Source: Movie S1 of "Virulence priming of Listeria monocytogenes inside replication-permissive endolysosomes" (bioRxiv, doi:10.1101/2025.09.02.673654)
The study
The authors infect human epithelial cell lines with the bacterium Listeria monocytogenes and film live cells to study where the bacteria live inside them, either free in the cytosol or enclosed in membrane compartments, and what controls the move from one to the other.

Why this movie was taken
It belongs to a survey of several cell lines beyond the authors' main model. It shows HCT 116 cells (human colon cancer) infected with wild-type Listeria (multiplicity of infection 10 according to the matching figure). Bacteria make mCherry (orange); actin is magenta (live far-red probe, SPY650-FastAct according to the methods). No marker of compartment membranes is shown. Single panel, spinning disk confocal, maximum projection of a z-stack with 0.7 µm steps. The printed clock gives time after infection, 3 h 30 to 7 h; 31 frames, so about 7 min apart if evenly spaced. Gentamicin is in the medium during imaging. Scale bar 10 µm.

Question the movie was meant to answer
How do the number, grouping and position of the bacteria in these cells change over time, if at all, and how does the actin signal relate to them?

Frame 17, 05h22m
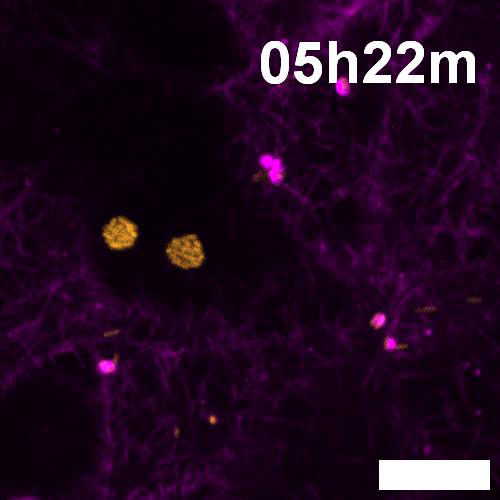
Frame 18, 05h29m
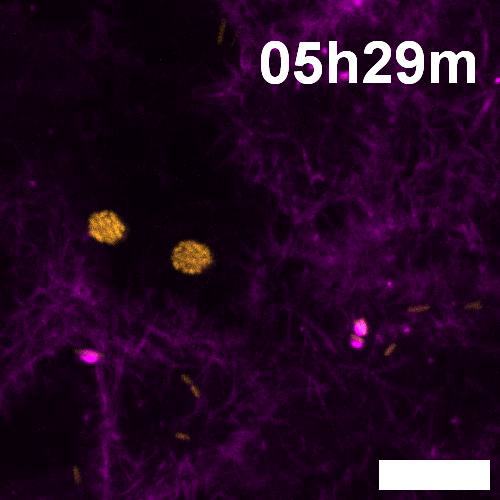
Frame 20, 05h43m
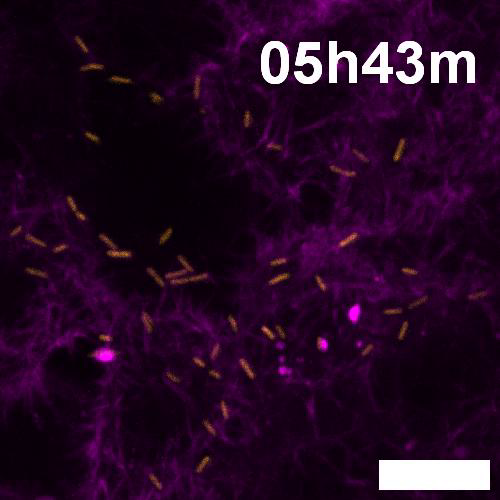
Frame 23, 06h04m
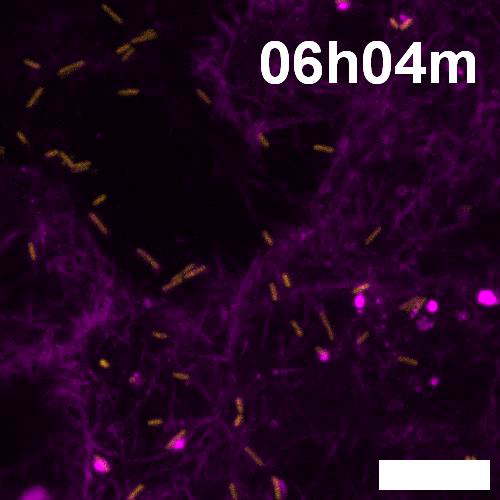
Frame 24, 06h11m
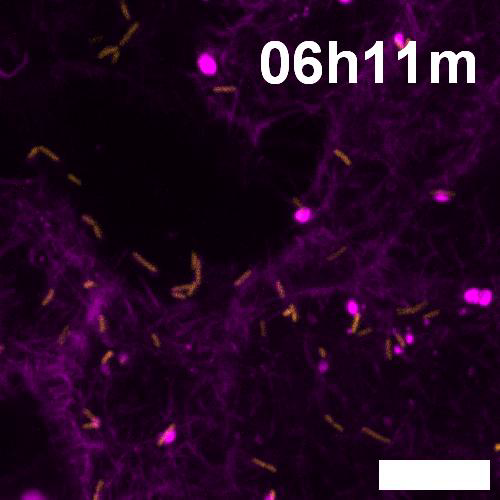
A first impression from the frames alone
Released bacteria spread in a burst without visible tails, then many rods nearly stop. Frames: rods reach much of the field within one interval and up to about 20 µm from the packets by 5 h 43. Afterwards many rods, especially along the zone's border, hold position for tens of minutes. No comet tail is seen, and nearly all rods are already separate at 5 h 36. Inference: a transient fast process did the spreading. Candidates are outflow from pressurised compartments, diffusion in a watery space, host contraction, or short propulsion missed between frames. Steady tail-driven motility should not die away this way.

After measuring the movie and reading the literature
Freed Listeria scatter fast, few with bright actin
In one filmed colon cancer field, Listeria freed from two packed compartments scattered widely within seven minutes, few of them with bright actin beside them, and then slowed gradually rather than stopping; the cause is untested.

The tests that would settle the cause are missing: an ActA mutant, an Arp2/3 inhibitor, beads, and imaging every second. What follows is one release episode in one HCT 116 field.

Two packets of Listeria are intact at 5h29 and gone at 5h36. The excess bacterial area then has a median of 6.5 µm from the old sites, with a tenth beyond 15.5 µm. It reaches about 10-14 µm over the next six frames, unevenly, near the 15.5 µm of a uniform fill. A fast first step and a slower spread are seen; the field edge hides the rest.

Bright actin is scarce just after release: 9 of 128 rod-frames at frames 19-21, against 15 of 41 before and 96 of 396 later. That speaks for scatter without strong tails. A lower threshold speaks the other way: 27 of 128 pass it, and 21 of 128 exceed their own local 95% level where six would by chance. Weak or dying tails may be there.

The rods slow but do not stop. Near matches within 1 µm rise from about a fifth to 27-52%, yet only 7-20% of rod pixels overlap with the next frame. Lone rods before release were often slow too.

The wide, one-interval scatter repeats in 0 of 4 testable movies. First-frame medians are 5.5 µm in Huh-7 (S2, inflated by older rods), 2.5 in LS174T (S3), and 2.5 and 1.5 in the LoVo movies S7 and S14; clumps are plain by eye. In S14, at 2.5 min steps, rods leave singly, which weakens pressure-driven ejection there; HCT 116 could differ.

Other hints are weak. Ladders of parallel rod images suggest sideways slipping during a z-stack, but parallel rods would look alike. In S14 actin does not fall reliably with distance from the clump. So I favour, at about even odds, a mixture of passive motion and short tail runs; tail runs alone remain a serious rival, as the source reports actin within minutes for many bacteria.

Fig S1B prints the scatter without comment. The supplement adds only legends. The nearest paper I opened, PMC7580998, already describes dispersal with release of membrane tension in LoVo cells. What is left as new is one measured spreading curve and an actin count in HCT 116.

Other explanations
1. Short actin-driven runs alone, about 30%. For: typical tail speeds of 0.1-0.3 µm/s (established knowledge) cover 15 µm in minutes; faint actin beside more rods than chance; fast recruitment in the source. Against: little bright actin at frames 19-21.
2. Outflow from a pressurised compartment as main cause, about 10%. For: round packets; PMC7580998 speaks of membrane tension released; the large first step in S1. Against: 4 of 4 other movies stay largely near the site in the first frame; in S14, 91-95% of excess area is within 6 µm for the first three frames. It could still differ in HCT 116, since only one HCT 116 episode was available.
3. Host contraction or bulk flow, about 7%. Actin-image shifts reach 1.2 µm at most; local flow untested.
4. Artefact or splice, below 3%: Fig S1B prints the same frames.
5. Flagellar swimming: unlikely at 37 °C (established knowledge); untested.

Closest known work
Nearest opened: PMC7580998 (passages), same laboratory, LoVo cells. Same: eSLAPs rupture, bacteria "dispersed into the cytosol", and the S9 Fig legend says membrane tension was released. Left as new: an HCT 116 episode with a measured spreading curve and a count of rods with bright actin.
Seen as abstract openings only, not opened: PMC2699634 (ActA polarity and tail speed), PMC5155589 (active particle motion in amoeba cytoplasm), PMC8371165 (IFITM3 and ActA/LLO in phagosomes). Six title-and-abstract searches plus one on the 2020 paper found no measurement of tail-free dispersal after vacuole rupture.

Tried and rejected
"Rods stop": rejected as worded. "No tails at all": narrowed to little bright actin. Fast scatter as general: 0 of 4. Explosive ejection as main driver: weakened by the other movies. Actin falling with distance in S14: not held. Earlier wording that most S14 area stays within 6 µm for 15 min: corrected; the raw fraction is 0.49 at frame 62, 0.58 after subtracting older bacteria. Ladders as proof of diffusion: not claimed. Drift and splice: rejected. S9: untestable. S13: not opened, limit reached.

